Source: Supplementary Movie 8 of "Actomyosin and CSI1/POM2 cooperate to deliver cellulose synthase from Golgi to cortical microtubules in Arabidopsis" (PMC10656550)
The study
The authors use live imaging of Arabidopsis seedlings to ask how cellulose synthase leaves the Golgi on its way to the cell surface, and what the cytoskeleton does in this.

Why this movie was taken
It is one of several example recordings from plants carrying three fluorescent markers, made to view Golgi bodies together with both cytoskeletal systems. GFP-STL2 (green) labels the Golgi, seen as ring-shaped bodies, and can also label some small compartments that contain cellulose synthase; mCherry-TUA5 (magenta) labels cortical microtubules; CFP-fABD2 (cyan) labels actin filaments. The yellow arrow marks the Golgi body being followed. The cells are epidermal cells, by the paper's default from the basal, no longer growing part of 4-day-old dark-grown hypocotyls, with no drug treatment described. Single merged panel, spinning disk confocal; six frames, printed clock 0 to 25 s (about 5 s apart if evenly spaced). Scale bar 2 µm.

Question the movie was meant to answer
How do the position and shape of the GFP-STL2-labelled Golgi body change over time, and how do these relate to the nearby microtubules and actin filaments?

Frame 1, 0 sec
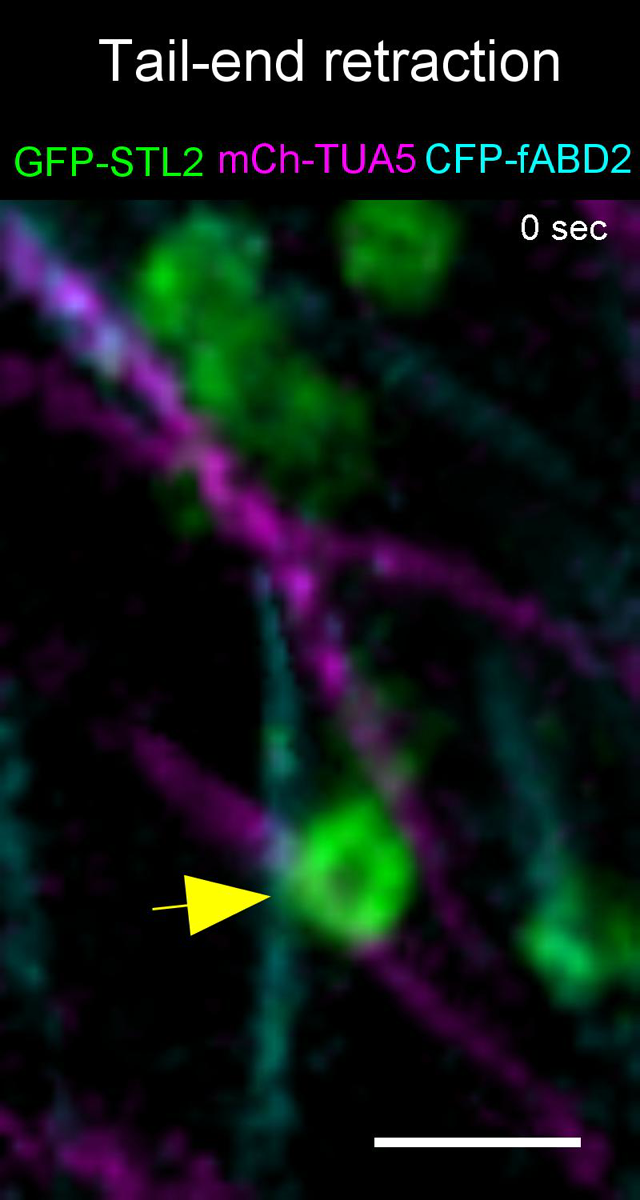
This is the thin cortical cytoplasm of a hypocotyl epidermal cell that has stopped elongating, where Golgi stacks share a narrow layer with cortical microtubules and actin. Cellulose synthase complexes assemble in the Golgi with help from STELLO proteins such as STL2 (PMC4906169), then travel to the plasma membrane directly or through small compartments. From other work, actin and myosin drive most Golgi movement in plant cells, while cortical microtubules mark favoured sites for delivering the complexes and can hold small compartments that contain them (PMC8745698). The experiment asks whether these two systems also act on the Golgi's own shape.

The followed Golgi body is now compact and nearly round, about 1.2–1.4 µm across. Its GFP-STL2 ring with a dim centre suggests a stack seen face-on, with the protein richer toward the cisternal rims. It overlaps one microtubule that emerges on both sides, a second microtubule skirts its flank, and an actin cable touches the opposite side, so either system could hold or pull it; overlap alone does not prove attachment. A faint GFP-STL2 lobe runs without a gap from the rim toward the flanking microtubule, reaching about 0.6 µm. It could be a weak extension of the rim or a small compartment pressed against the stack; fainter patches farther along that microtubule and on the actin may be separate compartments. Another Golgi signal near the microtubule–actin bundle is elongated, or is two neighbouring stacks.

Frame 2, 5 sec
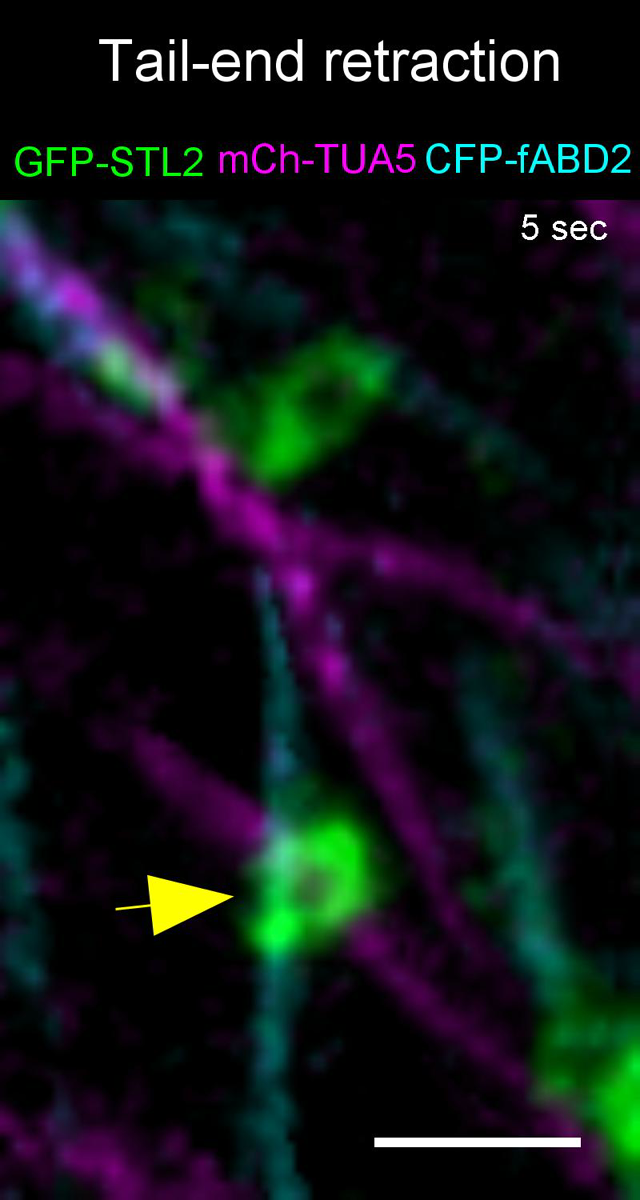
The followed Golgi body has shifted about 0.4 µm onto the actin cable and is changing shape there. Neighbouring Golgi move in different directions over the same 5 s, so this is real displacement within the cytoplasm, not drift of the whole cell. The microtubules cannot serve as a moving reference: their picture repeats that of 0 s down to its faint background. Against that picture, the stack has left the flanking microtubule but still overlaps the other one. At roughly 0.08 µm/s it is far slower than the 0.7–1 µm/s average for Golgi in tobacco leaf cells (PMC8514473), as expected of a stack that is tethered or only weakly pulled.

GFP-STL2 is now concentrated in a knob at the ring's edge, lying on the actin cable. Myosin or actin may be drawing out the cisternal rim, but a small compartment docking against the stack, or a tilt of the stack, could look similar. The faint lobe toward the flanking microtubule and the patch on the cable have gone; whether either joined the Golgi cannot be told at this interval.

Neighbouring Golgi have rearranged more, and one beside another actin cable has probably moved over 1 µm, so transport in this cytoplasm is active.

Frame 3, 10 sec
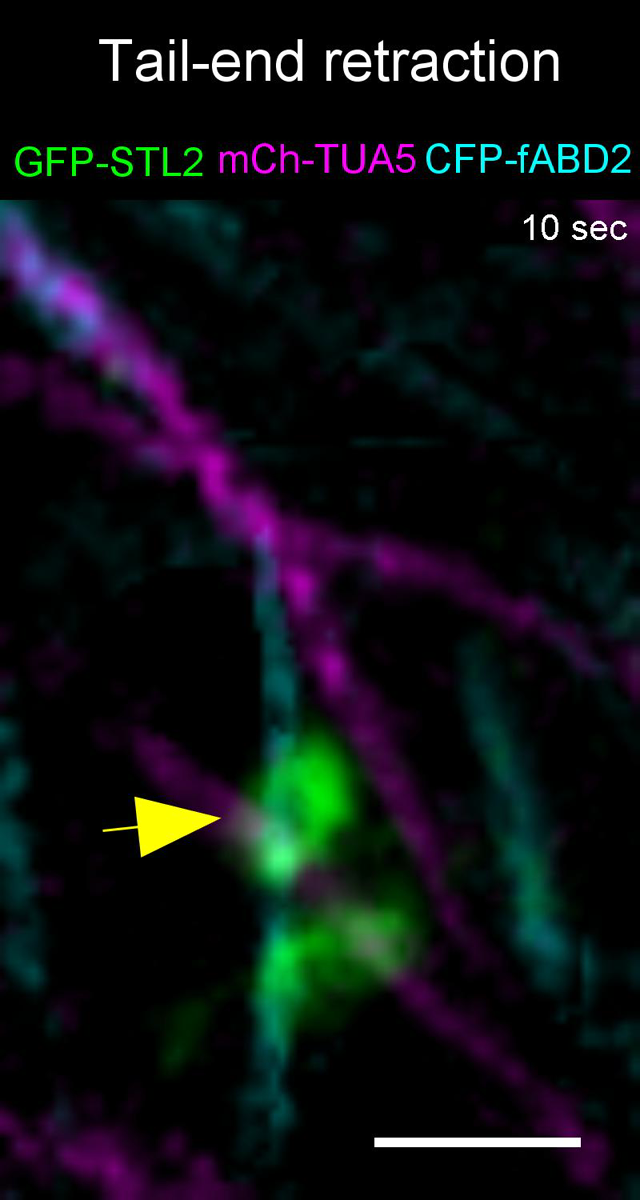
The Golgi body is now travelling along the actin cable as a whole, as expected if actin carries the stack; it has not clearly lengthened. Its centre moved about 0.7–0.8 µm, roughly 0.15 µm/s and faster than before. It is about 1.6 µm long, much the same as at 5 s, but narrower. GFP-STL2 still outlines a dim centre, now as an uneven ring that is brightest on the side away from the actin cable.

A bright GFP-STL2 knob lies at the rear, where the actin cable crosses the microtubule. It is probably the knob of 5 s, and it has come forward about as far as the ring, so it was most likely carried along rather than held back. Its arrival at the crossing puts it where either filament could catch it, but overlap cannot tell whether one does.

A second, dimmer GFP-STL2 body now lies behind, touching the same two filaments. It is probably another Golgi that moved in, since neighbours have left their previous sites. Part of it lies within about 0.3 µm of where the knob was at 5 s, though, so a piece left by the followed stack cannot be excluded at this interval.

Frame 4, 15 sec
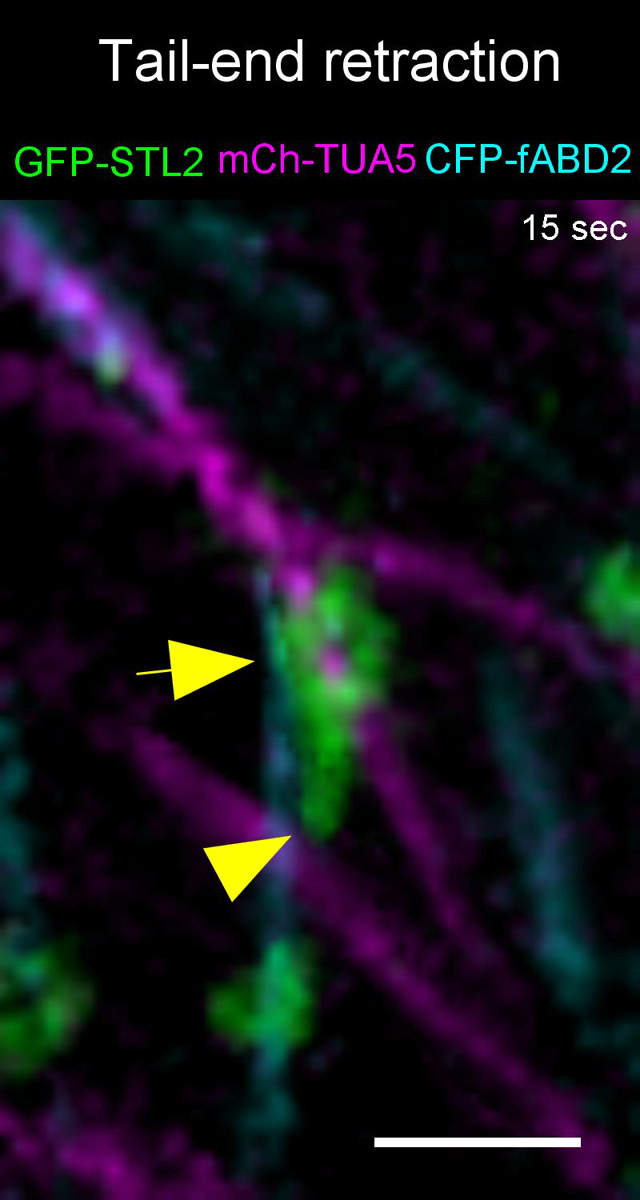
The Golgi body is being stretched: its ring has advanced about 1.5 µm (0.3 µm/s, faster than before) while its rear edge came forward only about 0.5 µm from the actin–microtubule crossing. It is now about 2.7 µm long, some 1.7 times its previous length, with a ring-like front and a tapering GFP-STL2 tail. This fits a pull on the front and resistance at the rear, probably actin–myosin force against a tether. The tail tip now lies between the two filaments, some 0.3–0.4 µm from the midline of each, so its position does not by itself choose between them. In another example from the same study (Movie 7), a tail tip stays put beside a faint microtubule signal while the Golgi moves on, which makes a microtubule hold plausible here; membrane drag could also slow the rear.

The front still borders the actin cable but now overlaps the flanking microtubule, visible through the ring's dim centre, so it may have gained a second contact.

The dimmer body behind is now clearly separate, smaller and on actin away from the crossing, favouring an independent Golgi if it is the same one. A small GFP-STL2 spot lies on the microtubule–actin bundle, possibly a cellulose-synthase-containing compartment.

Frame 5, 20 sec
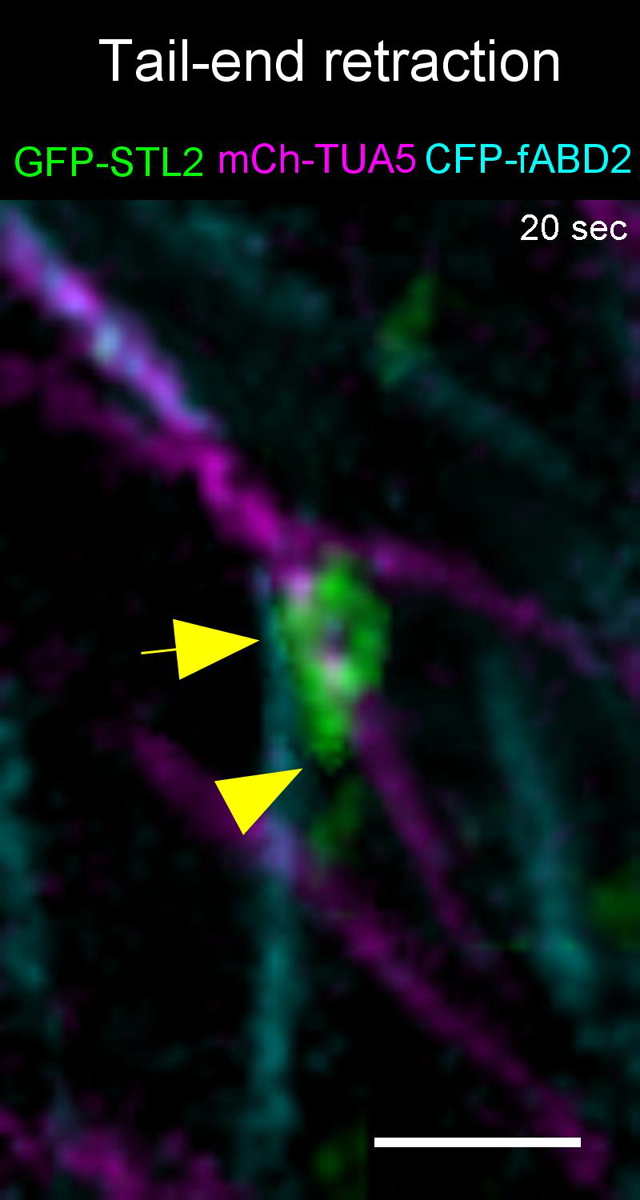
The Golgi body is losing the far end of its tail, and its ring has almost stopped. The tail tip now lies about 0.7 µm closer to the ring's earlier position, at least 0.14 µm/s on average, while the ring shifted only about 0.15 µm, so the stack shortened from about 2.7 to 2.1 µm from the rear rather than moving on as a whole. Probably the rear hold gave way and tension in the stretched membrane drew the tail in. The part of the tail nearest the ring has not visibly thickened or brightened, however, and ring and tail base repeat their fine GFP-STL2 pattern of 15 s. The picture therefore shows tail signal lost from its far end, not membrane seen flowing into the ring, and thinning or breakage of the distal tail remains possible.

A faint GFP-STL2 patch lies between the new tip and the rear microtubule, partly where the tail was. It could be a thin strand still joined to the tail, a shed fragment or an arriving compartment. In a retraction example sampled every 2 s (Movie 12), a similar faint strand trails the ring just before the tail is gone, which favours the first reading.

The ring still borders actin and overlaps the flanking microtubule near a microtubule junction, a contact that may now be holding it. The dimmer body has left its place on the actin cable and other neighbours have moved too, consistent with independent Golgi traffic.

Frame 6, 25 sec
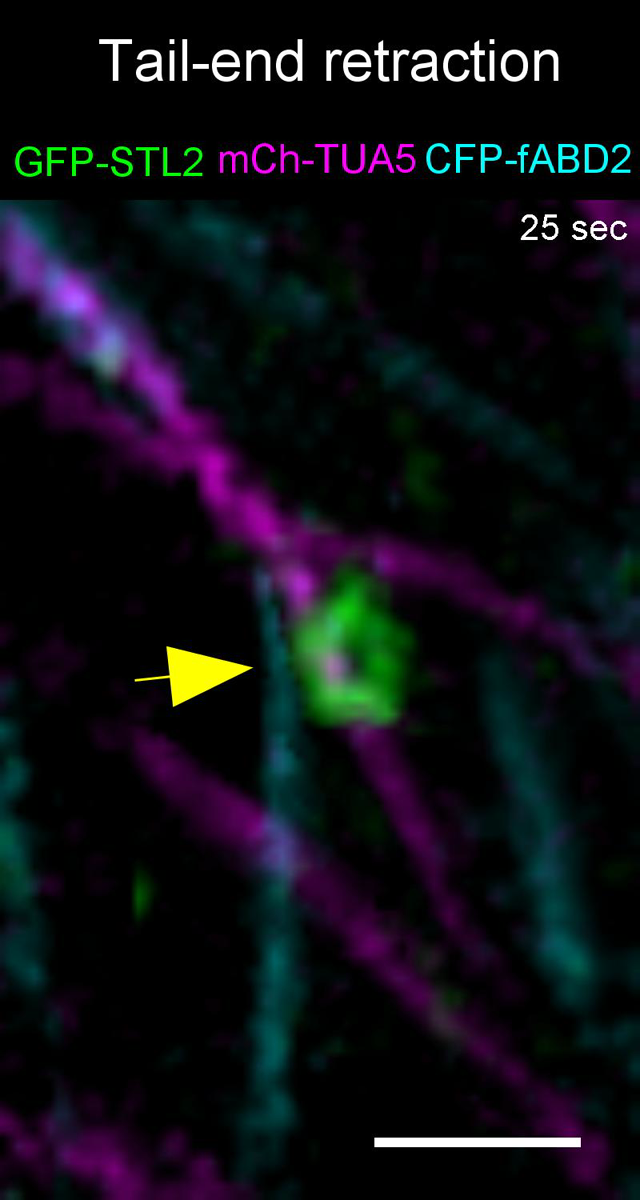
The Golgi body has lost its tail and is compact again, as expected if stretched membrane recoils once its rear hold is lost. It shortened from about 2.1 to 1.5–1.6 µm, and the tail base that remained at 20 s is gone. GFP-STL2 again forms a nearly closed ring, with a rather straight rear edge about 0.4 µm ahead of the former tip. The ring did not brighten as the tail disappeared, apart from a small spot at its rear rim, so return of the tail's membrane to the stack is likely but not seen directly.

The ring repeats its fine pattern of the previous frame, displaced about 0.2 µm back and 0.15 µm away from the actin cable. Living Golgi rarely keep such detail over 5 s in the companion movies, so the frame gives little independent evidence that the ring itself changed shape, and this small backward step should not be read as recoil. The ring still overlaps the flanking microtubule, which emerges on both sides. Actin pull may have eased and the microtubule may now hold the stack, though overlap cannot prove either.

The faint patch behind the tail has almost vanished. It may have been drawn in, left or gone out of focus; a dim spot now on the rear microtubule cannot be linked to it. No bright compartment stays at the former tail end, so the frames favour retraction over release without excluding a dim fragment.

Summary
In this non-growing epidermal cell, Golgi stacks that make and export cellulose synthase move through thin cortical cytoplasm crossed by actin cables and microtubules. Known actin–myosin transport moves plant Golgi, so a stack that is also held elsewhere should be stretched.

The followed stack is a compact GFP-STL2 ring, about 1.2–1.4 µm across, at 0 s. By 5 s it has shifted about 0.4 µm onto the actin cable, with a bright knob at its rim. By 10 s the whole body, knob included, has moved about 0.75 µm along the cable without lengthening, and the knob lies at the actin–microtubule crossing. By 15 s the ring has advanced at about 0.3 µm/s and the stack is about 2.7 µm long, its tail tip between the actin and the microtubule. By 20 s the ring has almost stopped beside a microtubule junction and the far part of the tail is gone. By 25 s the rest of the tail is gone too, leaving a ring about 1.5 µm long, some 2 µm from its start. Probably a rear hold gave way and membrane tension drew the tail in.

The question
The movie answers this partly. The stack moves (0–15 s), is stretched between 10 and 15 s, then loses its tail with little net movement (15–25 s). Neighbouring Golgi move differently, so this is not drift of the cell. Its path follows the actin cable, supporting actin-driven transport. The rear knob lies on the actin–microtubule crossing at 10 s, but the tail tip at 15 s is about equally far from both filaments, so a microtubule anchor is plausible mainly by comparison with the study's other examples. The final ring overlaps another microtubule (15–25 s).

The microtubule picture is the same in all six frames, and the actin picture at 15–25 s is nearly that of 0 s, so the movie cannot show whether the filaments moved, grew or shrank. The ring also repeats its fine pattern from 15 to 25 s, so only the tail carries clear new information there. Overlap, in one Golgi body sampled every 5 s without drugs, cannot prove attachment, show which filament exerts force, or show that a compartment was released.

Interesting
First, the stack is compact again after stretching to about twice its starting width. Tilt alone should not make a disc of this size appear 2.7 µm long, so real deformation is likely, though a second overlapping body is possible. The deformation is concentrated in the tail. In the study's Movie 3, GFP-STL2 tails largely lack the cis-Golgi marker SYP32, so cis membrane may not be drawn out with them. Faster volumetric imaging with medial and trans markers would show which cisternae stretch.

Second, the ring stops while overlapping a microtubule near a junction. The stack may pass from actin pull to microtubule holding; my confidence is low. Depolymerising microtubules with oryzalin, or actin with latrunculin B, and comparing pauses, tail formation and retraction would test this, with the filaments imaged afresh at every time point.

Third, a faint GFP-STL2 patch lies between the shortened tail and the rear microtubule at 20 s, and has almost gone by 25 s. A trailing strand is the likeliest reading: a similar one precedes complete retraction in Movie 12, whereas the successful release in Movie 7 leaves a bright spot at the tail end for at least 5 s. A dim shed compartment or passing vesicle remains possible. The ring does not brighten as the tail goes, so the tail's fate is not directly shown. Sub-second imaging with labelled cellulose synthase would separate these.

